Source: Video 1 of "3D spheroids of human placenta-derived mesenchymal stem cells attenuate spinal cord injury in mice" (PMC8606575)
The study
The authors isolate mesenchymal stem cells from full-term human placenta, grow them either as a conventional flat layer (2D) or in a material-free 3D culture, and compare the two in vitro and after transplantation into mice with spinal cord injury.

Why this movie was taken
It is part of the basic description of the 3D culture, recording live cells in real time. The supplement describes Videos 1 and 2 together as brightfield and immunofluorescence; this single-panel greyscale file appears to be the brightfield one, with no fluorescent marker shown. In the methods, passage 3-5 cells are seeded by the hanging-drop method, 20,000 cells per drop, in DMEM with 10% serum; the paper does not say exactly which vessel or stage was filmed. No drug or injury treatment is mentioned for this movie. The printed clock runs from 0h00m to 20h30m over 42 frames, so about 30 min per frame if evenly spaced. Scale bar 500 µm.

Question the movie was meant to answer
How do the arrangement and overall shape of the cells change, if at all, over time in 3D culture?

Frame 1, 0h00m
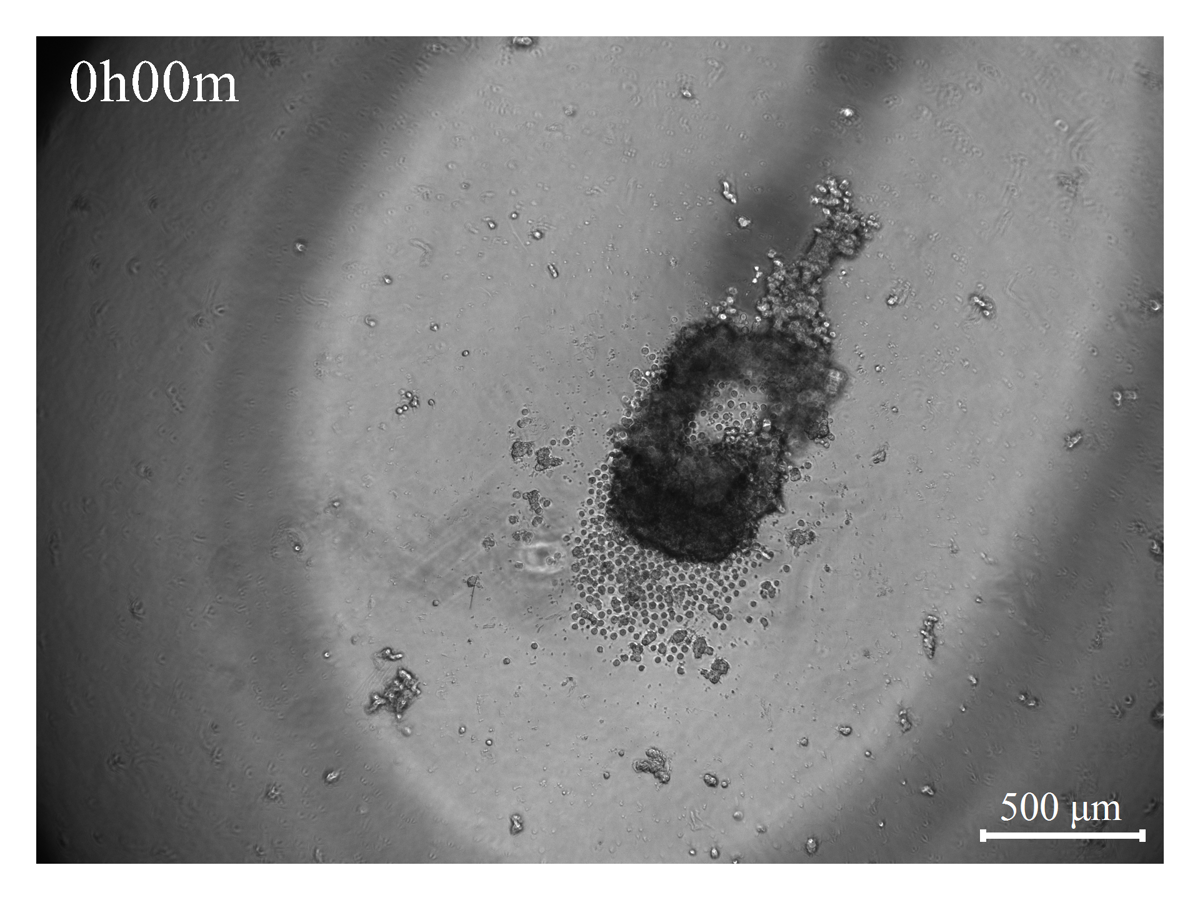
Human placental mesenchymal stem cells normally attach to a stiff dish through integrins and spread into spindle shapes. In a material-free 3D culture they lack that firm foothold and stick mainly to one another. In spheroids generally, cells are thought to gather loosely first, helped by integrins and matrix fibres, and then to bind more strongly through cadherins [PMC6953111]. Placental MSCs in hanging drops raise N- and E-cadherin while integrin β1 and stress fibres fall, and take about 36 hours to assemble fully [PMC5431137]. The movie tests whether, and how far, these cells reorganise this way over 20.5 hours; brightfield shows the shape of the group but none of these molecules.

At the clock's zero, assembly is already under way but incomplete. Many cells have joined a thick mass about 700 µm long, dark because stacked cells scatter and absorb light. It is irregular and elongated, denser at one end, with a gap in which single cells are still visible, so the mass has not closed into a solid body. A trail of loosely clumped cells extends from the other end. Beside the denser end, separate round cells lie in a near-single layer, with small clusters among them. These cells are not spread or spindle-shaped, which fits weak attachment to the surface below. Whether the loose cells are viable and will join cannot be told yet.

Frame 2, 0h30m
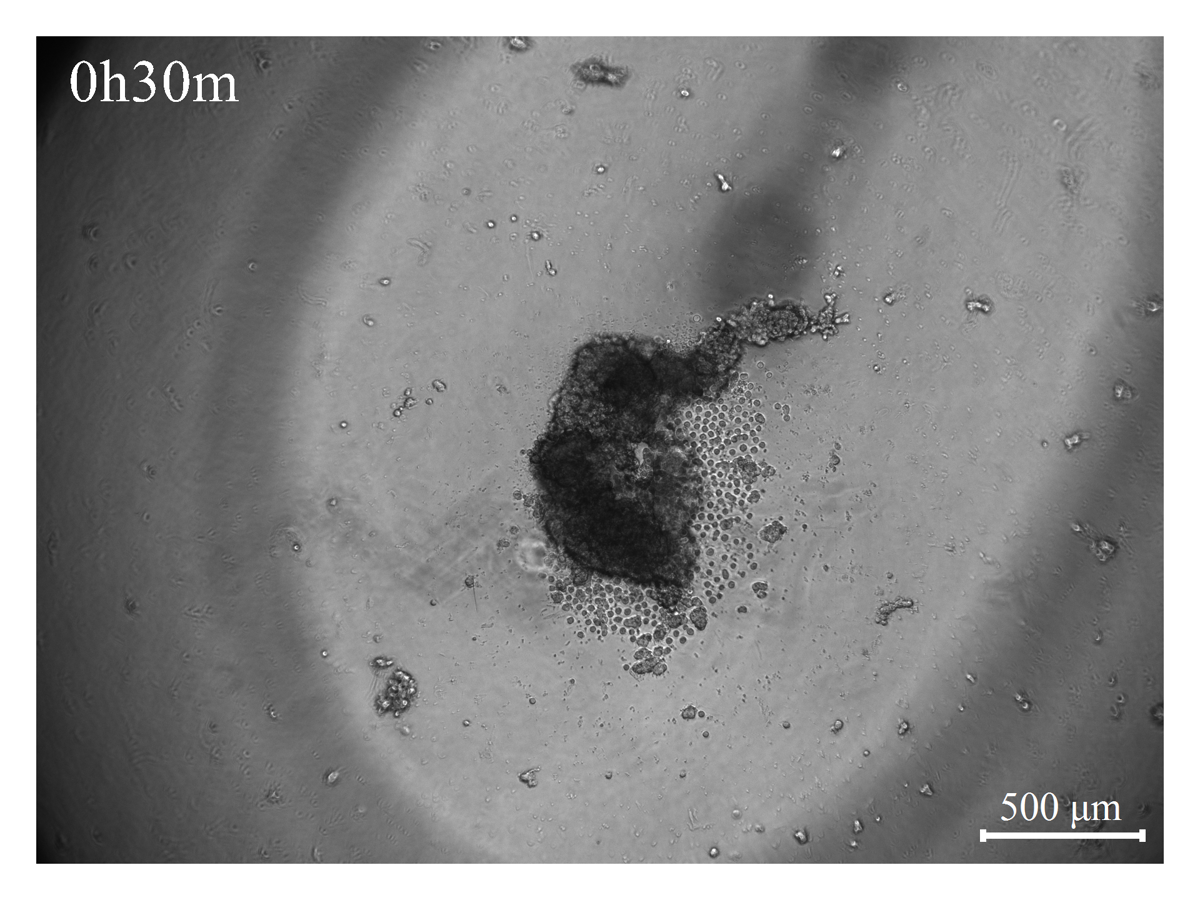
The aggregate is behaving as one connected sheet that moves, swings and folds. In half an hour its bulk has shifted roughly 250 µm sideways, the thin end farther (about 300 µm) than the dense end, and its trailing arm has swung round with it, while neighbouring landmarks stayed put. This is much faster than MSCs usually crawl, so the cells probably slid together as a weakly anchored body, through uneven contraction, fluid movement or both.

The large gap has shrunk to a small slit, by folding, contraction or both; brightfield cannot separate these. Closure is less complete than it looks: in the companion fluorescence movie of the same aggregate, the labelled mass still has a hole about 160 by 110 µm there, so thin or weakly labelled cells probably span part of it. The mass is still about as long as before, so it has not yet compacted much overall. In the arm, loose clumps have merged into a smoother-edged cord, suggesting stronger cell-cell adhesion.

Round single cells now lie exposed where the mass used to be, including the gap's former position. The cells seen through that gap were therefore probably a layer beneath the mass, left behind as it moved. They remain round and mostly separate.

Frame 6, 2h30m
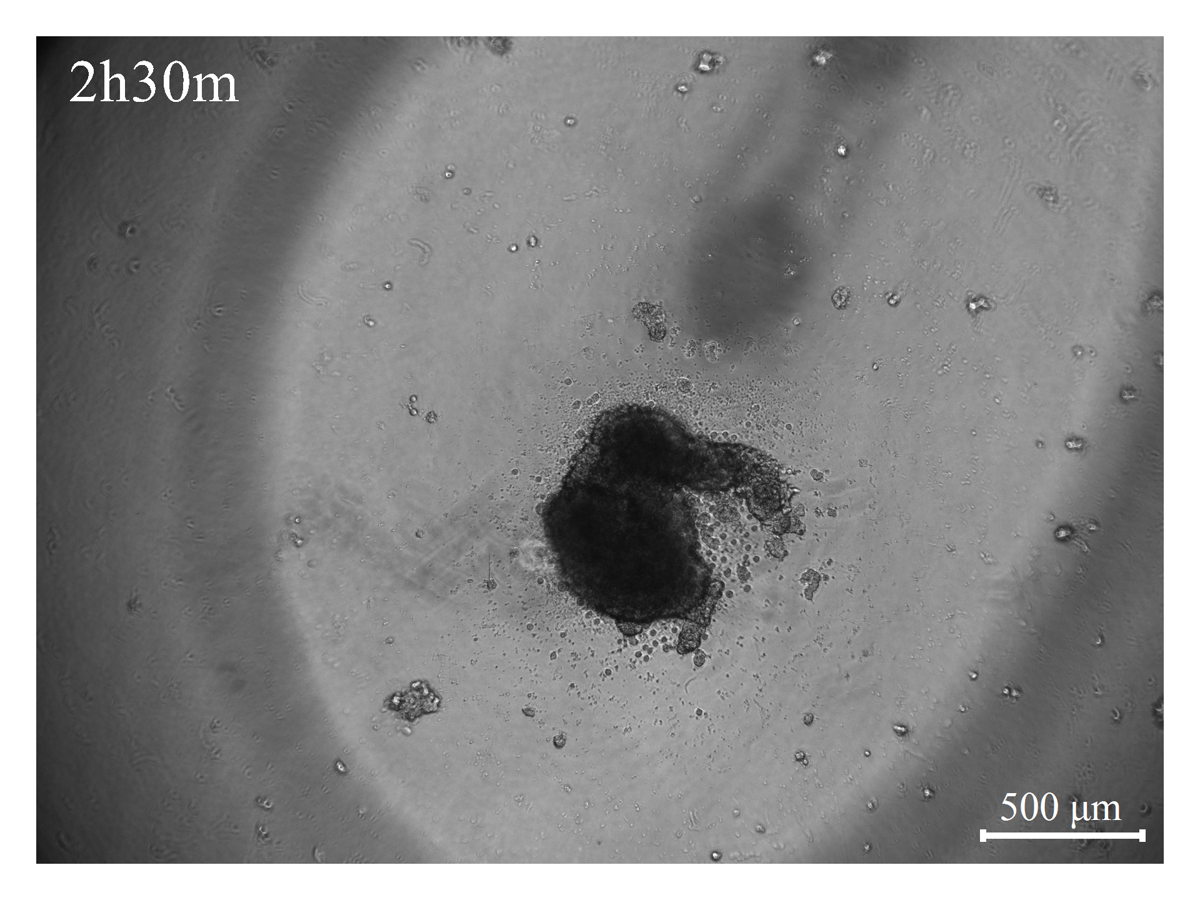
The stem cells are now pulling their folded sheet into a thicker, more continuous body, while the aggregate also shifts as a whole. The slit fades and is gone by 2h30m, and the main mass shortens from about 770 to 670 µm while becoming more opaque, so cells are probably packing or stacking more deeply. Its thin upper end pulls in fastest during the first half hour, then slows. Cadherin adhesion and actomyosin tension could drive this, but brightfield shows neither.

The arm shortens and curls toward the body without merging, so a cleft remains and the aggregate is still lobed. At the opposite edge, small clusters become attached. Fewer single cells are exposed, some because the mass has moved over them, so their loss from view does not prove recruitment.

A separate clump drifts steadily about 750 µm toward the aggregate, too fast for MSC crawling. Settling along a curved drop surface or fluid flow probably carries it, strengthening the case for passive transport alongside contraction.

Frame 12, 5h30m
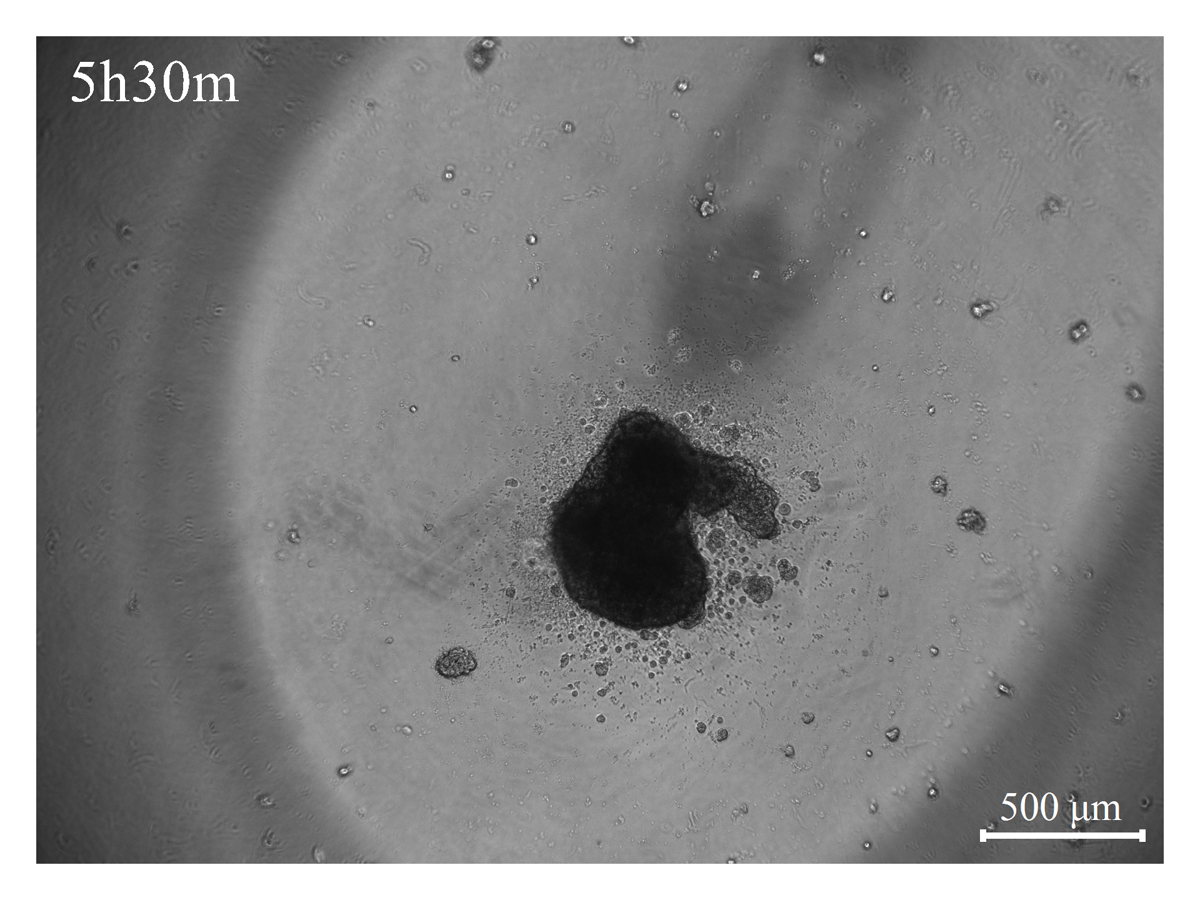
The stem cells are now smoothing and tightening their existing clumps while taking in a new one, and the main aggregate has nearly stopped travelling. Its length changes little (about 690 to 675 µm), but the notch between its lobes fills within the first half hour. The clump that had been drifting in arrives as two joined lobes and touches the aggregate's narrow upper end by 3h30. It is pressed against the edge at 4h00, a small bump at 5h00 and smoothed over by 5h30. It has probably fused, although slipping underneath would look similar. The small clusters on the lower edge are drawn into a rounded contour in the same way. Adhesion, with tension along the outer cells, would minimise exposed surface like this.

The arm shortens by roughly a fifth, and its ragged tip becomes a compact, blunt lobe. It stays partly translucent and separated from the body by the cleft, so fusion lags there.

A different clump, detached on the side away from the arm, is the clearest evidence for tightening from within: it shrinks from about 170 to 130 µm across and grows rounder, mostly while hardly moving, then jumps about 130 µm toward the aggregate between 4h30 and 5h00, probably passively. Other small clusters gather beside the cleft, with round single cells around them. Recruitment is therefore incomplete, and those cells' viability remains unknown.

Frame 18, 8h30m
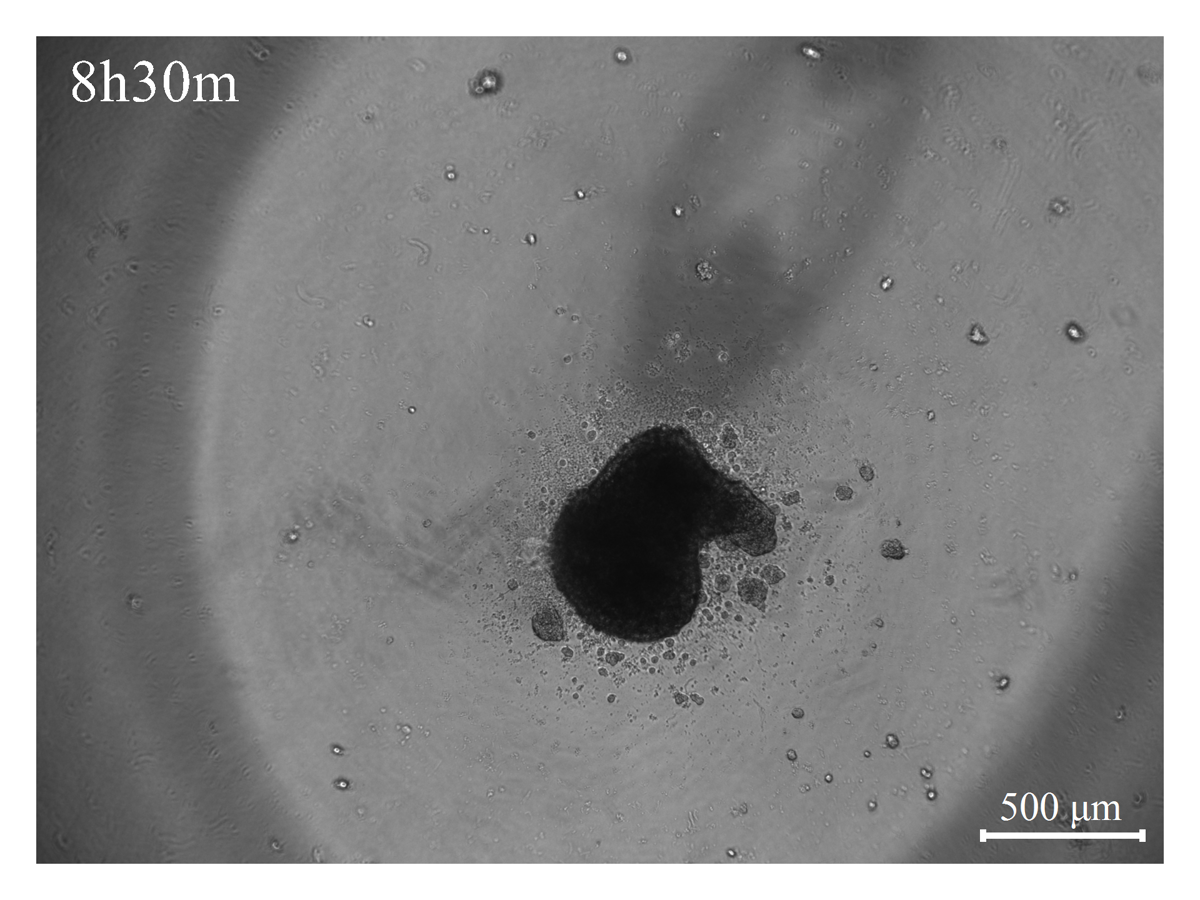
The stem cells are now turning a lobed aggregate into one body, mainly by fusing the arm with it rather than by further shrinkage. The aggregate stays about 670 µm long while the arm's base thickens and darkens, its shoulder smooths into the main contour and the inner end of the cleft fills gradually by several tens of micrometres. Cells there are probably making new contacts that zip the two lobes together, with surface tension rounding the join. The arm's tip remains translucent, so fusion is incomplete. The last small bump on the lower edge is also absorbed.

The detached clump travels about 300 µm, in a jump between 6h00 and 6h30 and then a slower approach, and now almost touches the aggregate. Other clumps move inward from the opposite side in separate steps. This convergence favours settling into a low point over one-way flow. Adhesion would then act once clumps touch; nearby clusters and round single cells are still not incorporated.

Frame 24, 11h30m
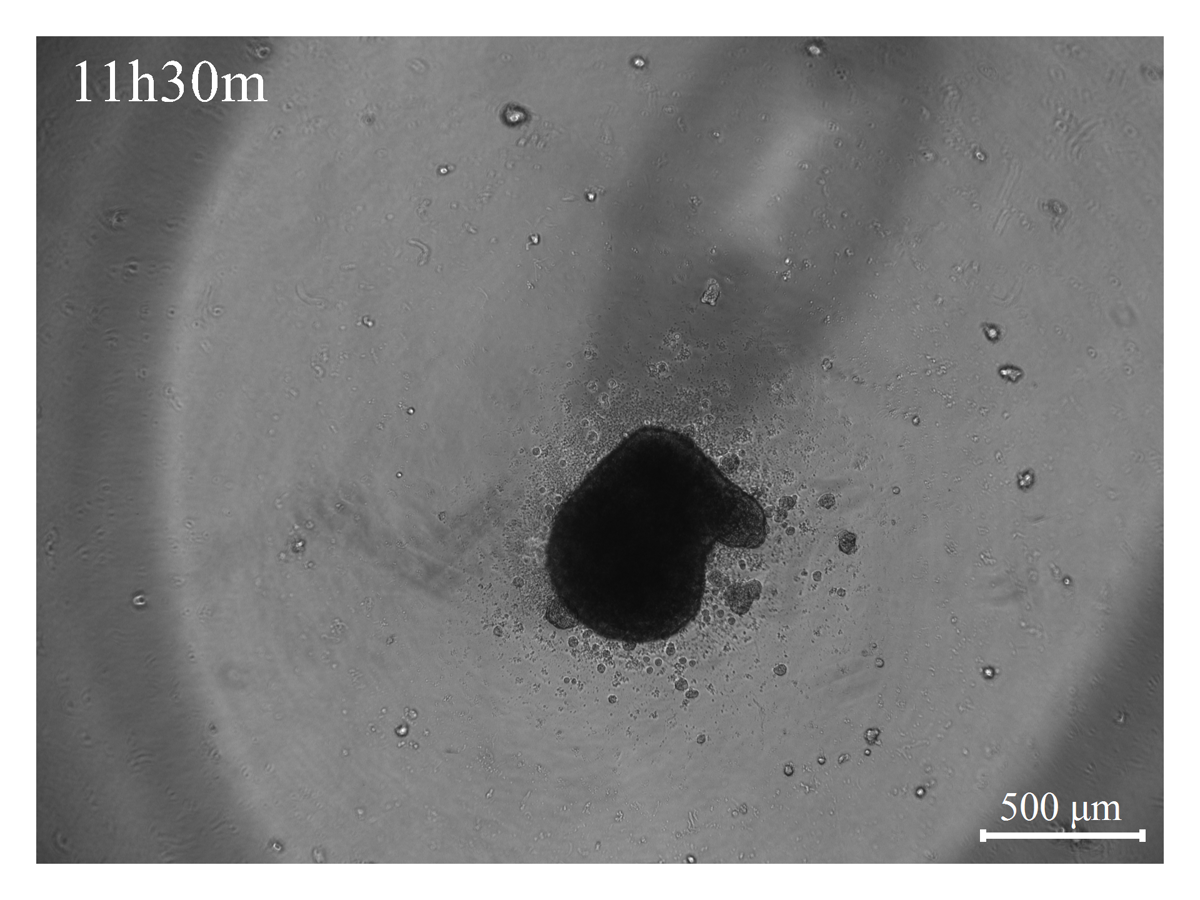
The stem cells are still drawing the lobed aggregate into one rounder body, more by redistributing than by packing tighter. The aggregate stays about 670 µm long while the main body widens by a few tens of micrometres. Over the same period the arm shortens by a similar amount, its tip grows smoother and more opaque, and the cleft fills slightly at its inner end. Adhesion and cortical tension probably pull arm cells into the body, as when two drops of tissue coalesce, but single cells cannot be followed here. The slow pace suggests that cells must exchange neighbours within an already cohesive mass.

The detached clump slips further inward and now partly overlaps the lower edge. It may be docking or lying beneath, so fusion is not proven. Beside the cleft, two clusters join into one still-lobed clump, showing that small aggregates also stick to each other. Another cluster farther out moves inward about 140 µm, mainly in two steps, which again suggests passive transport. Many round cells remain outside.

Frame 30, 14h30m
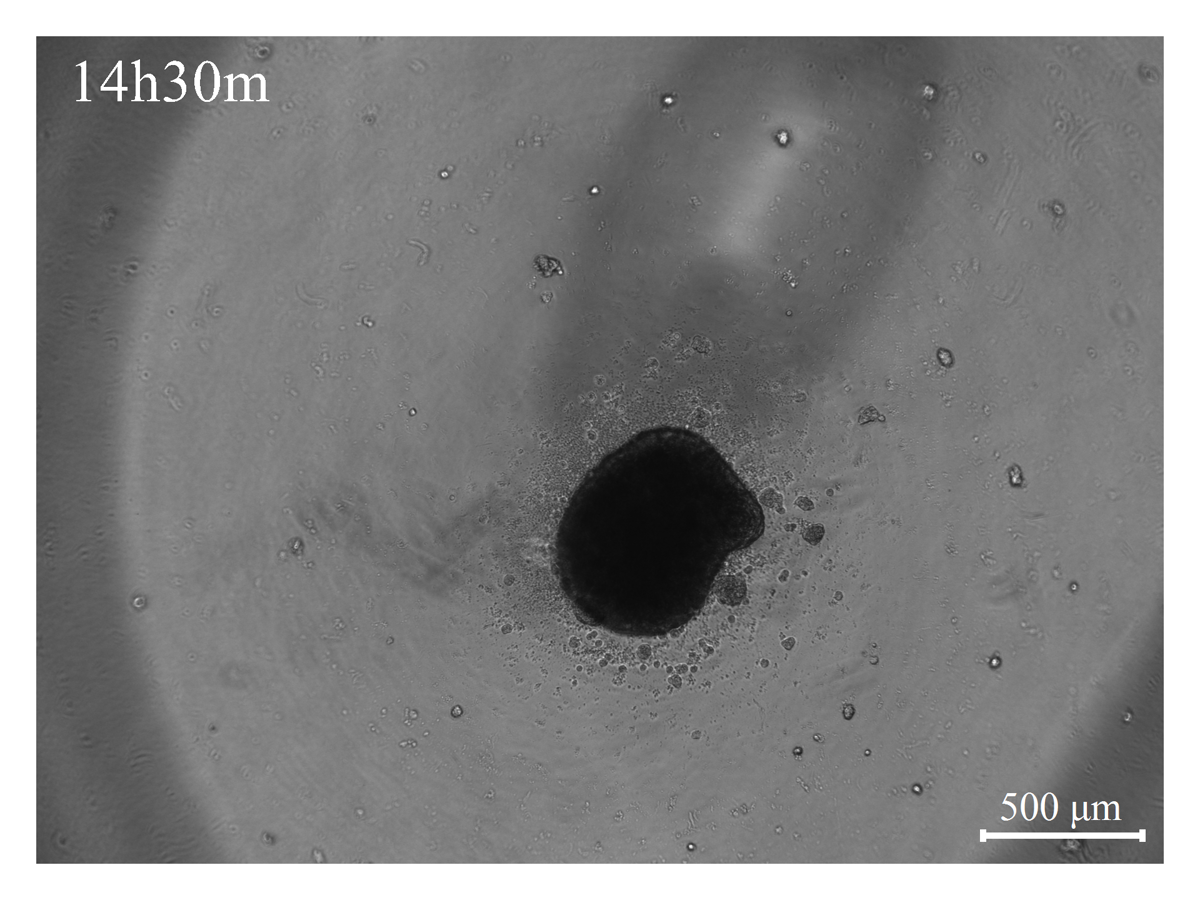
The stem cells are completing the fusion of the arm into the main body, so a lobed aggregate becomes nearly one rounded mass. The arm shrinks to a blunt, much darker shoulder that is still slightly translucent at its rim, its upper join loses its concavity, and the cleft fills gradually to a shallow notch. The aggregate's length barely changes (about 670 to 650 µm) and its outline shows no clear loss of area, again favouring redistribution over tight compaction. Spreading cell-cell contacts and surface tension probably drive this.

The detached clump at the lower edge fades to a low bump, consistent with incorporation. In the companion fluorescence movie it is a bright-rimmed patch at the aggregate's edge, so it has docked but its cells have not yet blended with the rest. The lobed clump beside the cleft rounds up and now abuts the aggregate, the step before possible fusion.

Outlying clumps approach from several sides, two of them by roughly 450 µm or more, strengthening the case for passive settling toward a low point. Many round cells are still outside, so recruitment remains incomplete.

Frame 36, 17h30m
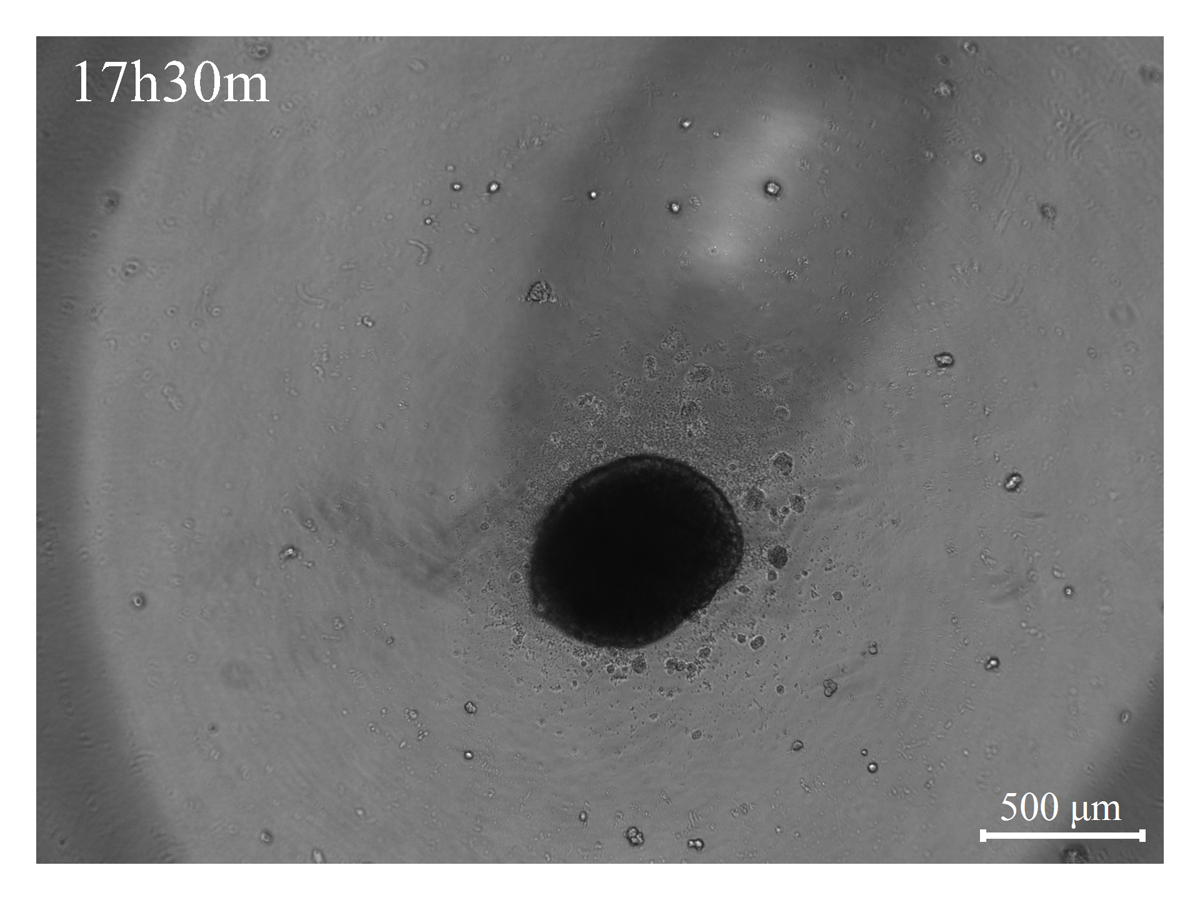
The stem cells have now joined their last large lobe to the main body, so the aggregate becomes a single, slightly oval spheroid. The shoulder flattens and the notch fills over three hours, leaving a nearly smooth curve. The aggregate remains roughly 650-660 µm long with no loss of projected area, so cells are probably redistributing under adhesion and surface tension more than compacting. From about 16h00 its long axis also begins to turn, by roughly 20 degrees, so the body is starting to rotate or tilt as it rounds.

The neighbouring clump helps close the notch: it disappears against the aggregate mostly within the first hour, leaving a low bump that is gradually smoothed. Contact was thus followed by probable fusion, though slipping underneath cannot be excluded. The clump that docked earlier is carried along with the aggregate's surface in the companion fluorescence movie, as an attached clump would be.

The aggregate slides by about 85 µm while fixed landmarks stay put. One nearby clump moves about 140 µm, but two others beside it move only about 35-50 µm, so the neighbourhood does not drift as one raft; the cause of the slide is uncertain. An outlying clump also moves inward about 300 µm and rounds up, so its own cells are still tightening. Many round cells remain outside.

